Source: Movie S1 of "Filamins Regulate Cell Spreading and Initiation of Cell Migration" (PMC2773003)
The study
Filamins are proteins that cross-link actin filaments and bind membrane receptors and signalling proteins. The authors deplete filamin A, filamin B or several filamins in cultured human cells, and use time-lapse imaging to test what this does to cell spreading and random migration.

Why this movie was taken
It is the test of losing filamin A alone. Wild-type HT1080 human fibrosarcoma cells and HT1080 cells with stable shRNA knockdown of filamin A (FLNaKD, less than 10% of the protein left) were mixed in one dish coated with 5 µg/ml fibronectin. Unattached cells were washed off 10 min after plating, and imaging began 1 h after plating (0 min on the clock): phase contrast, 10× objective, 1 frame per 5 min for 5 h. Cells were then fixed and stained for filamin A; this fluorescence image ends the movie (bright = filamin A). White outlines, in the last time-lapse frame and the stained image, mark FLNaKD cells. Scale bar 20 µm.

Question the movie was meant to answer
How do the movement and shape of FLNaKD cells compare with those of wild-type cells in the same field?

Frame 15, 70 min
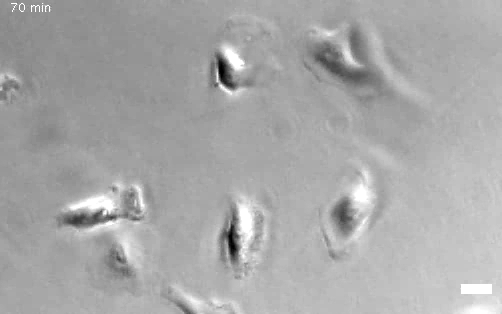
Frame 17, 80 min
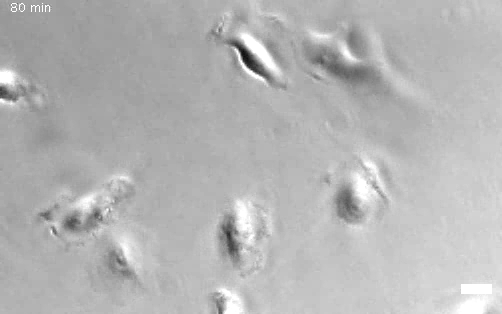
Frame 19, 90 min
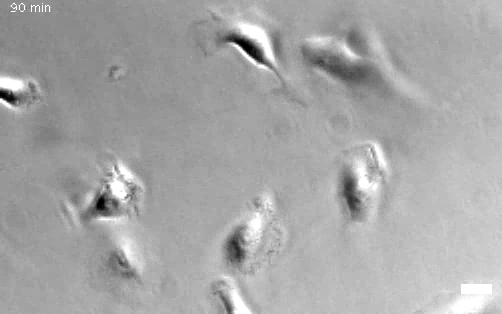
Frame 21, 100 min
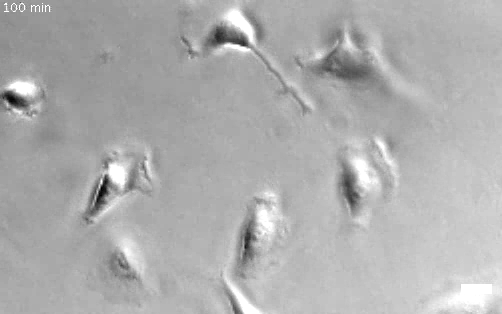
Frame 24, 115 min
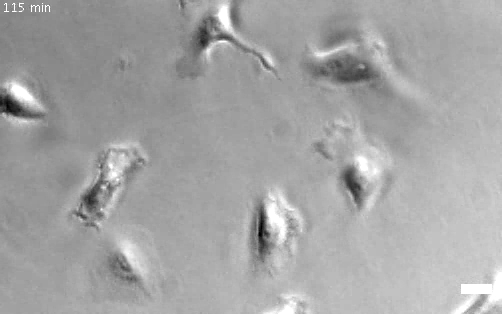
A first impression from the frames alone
Knockdown cell cycles between a smooth polarised state and a flat state ruffling at several edges, and usually recovers the same axis. Seen: ruffling spreads to the rear or flanks at about 80, 115, 135-140, 230-235 and 260 min. Between these episodes the cell is tapered or column-like with ruffles mainly at one end (about 70, 90-105, 125, 145-165, 225, 245). The first three multi-edge episodes are 20-35 min apart, and each ends with the earlier front restored. The lapse at 230-235 also returns to the lower front. The notes count two failed rear protrusions; the whole movie suggests a recurrent pulse. Inference: an excitable Rac/actin pulse may periodically override polarity, while a slower rear cue (myosin, adhesion pattern or microtubules) survives and restores it without normal filamin A levels.

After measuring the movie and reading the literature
Crawling cancer cell sometimes ruffles at its rear
One cancer cell with little filamin A twice put out ruffles at its tail, and a third time along its sides, then went back to a tapered shape, but its front never disappeared, no regular timing could be shown, and the two other low-filamin cells tracked in the field did this little.

What cannot be tested comes first: no signalling reporter or inhibitor was imaged, and too few cells are in the field to link the behaviour to filamin A.

What is seen: one of three measured knockdown cells, the leftmost, spreads a broad lamella from its rear at 75-85 min and ruffles at a blunt rear at 110-115 min, each time becoming tapered again. At 135-140 min its flanks ruffle but the rear hardly changes. Thus 3 of 5 listed episodes are its own, 2 of them clear at the rear; the other two occur in contact with a wild-type cell. Rear texture is 6.2 and 8.2 at 80 and 115 min, against a median of 3.65. It is not raised at 75 min and is mildly raised at 60 and 100 min, so the states are less cleanly separated than the first reader wrote.

The larger story is not supported. The front carries ruffles in 28 of 28 frames from 60 to 195 min, so it is not lost and restored. The axis changes by +19, +17 and -5 degrees across the three episodes, like the ordinary 11-15 degrees over the same lags. The gaps between onsets are no more regular than random (p=0.14), and no period is found for this cell; with so few events a rhythm is not excluded. One other knockdown cell gave an uncorrected 47-min peak.

Do other cells do it? I counted frames with ruffles on opposed edges in six cells. This cell is highest in frames 13-40 (0.75), above wild-type cells (0.50 in 8 usable frames, 0.33 and 0), which goes against calling it wholly ordinary. Over all usable frames one wild-type cell equals it (0.75 v 0.72). The other two knockdown cells are low (0.07, 0.14), which counts against a knockdown effect. Of three other movies, none shows the full claim; each has one loosely related event, including tail ruffling in a wild-type cell.

The best explanation, inferred from shape, is competition between protrusions in an actively ruffling cell, where the secondary edge usually loses. A Rac/Rho wave reaching the rear is possible and already published in other cells (PMC7380942). Filamin A as the cause is untested.

The source paper's Figures 1, 2, 4 and 5 and the passages read do not show such episodes; endpoint measures would miss them. What remains is a small, real, single-cell observation.

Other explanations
1. Excitable Rac/actin or Rac-Rho wave reaching the rear, with slow polarity memory. Needs: reporter, faster imaging, rhythm test. For: published in other cells (PMC7380942); contrast and front texture fall with rear ruffling. Against: front not lost, axis held no better than drift, no rhythm shown (few events, 5-min sampling). About 0.18; untested.
2. Filamin A loss weakens rear suppression of Rac, for example through FilGAP. Needs: KD v WT counts, rescue. For: this KD cell is the most opposed-edged of six; FLNa-FilGAP link (PMC2654154). Against: 2 of 2 other KD cells are lower than 2 of 3 WT cells; no FLNaKD difference in directionality or circularity (Figure 2). About 0.07 as main cause.
3. Contact with the wild-type neighbour. For: touching and overlap from about 205 min. Against: cannot explain 75-140 min. About 0.6, for late events only.
4. Focus or display artefact. For: slight contrast dip of another cell at 75-80 min. Against: adjacent cell texture steady; outline itself changes. Below 0.03.

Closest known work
Nearest opened: PMC7380942 (passages): migrating MDA-MB-231 cells; Rac/Rho activity at the front spreads to the rear, rear retracts, initial pattern resumes. Same: transient rear change then old polarity. Different: reporter and model, bursts on a scale of minutes, filamin intact. Left as new: only the occurrence of two clear rear-ruffling episodes (plus one weak) in one filamin A-depleted HT1080 cell.
PMC10014943 (opened; passages): CHO-K1 cells, membrane oscillation and alternating directed periods, mixed-mode Rac/Rho/paxillin model; no filamin, no same-axis recovery in the passages read.
PMC2654154 (opened; passages): FLNa-FilGAP binding, Rac inactivation, lamella suppression; no rear episodes in the passages read.
PMC7153896 (not opened; abstract): depolarisation then repolarisation towards the opposite end on microlanes.
PMC8963884 (not opened; abstract): protrusion coupled to polarised trafficking gives persistence.

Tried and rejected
Automatic outlines merged the cell with neighbours; area and eccentricity discarded, tips placed by hand. Dark-ruffle pixels also pick up body shadow: rear counts exceed front counts at several frames outside the episodes (for example 118 v 48 at 100 min, with no large rear ruffle visible), so the rear was judged by fine texture and by eye. The ruffled-perimeter comparison (this cell 0.42, WT3 0.41, WT2 0.24, KD2 0.21, KD3 0.14, WT1 0.08) includes frames where WT3 touches the top border; a check repeats it for opposed edges with border frames removed, leaving 8 WT3 frames of frames 13-40, and there this cell exceeds WT3. KD2 gave a spectral peak at 47 min, p=0.008: it counts somewhat towards periodic ruffling in a KD cell, but is one of six cells tested, uncorrected (about 0.05 after correction), and not the period claimed. Whole-frame drift estimates followed moving cells and were not used.

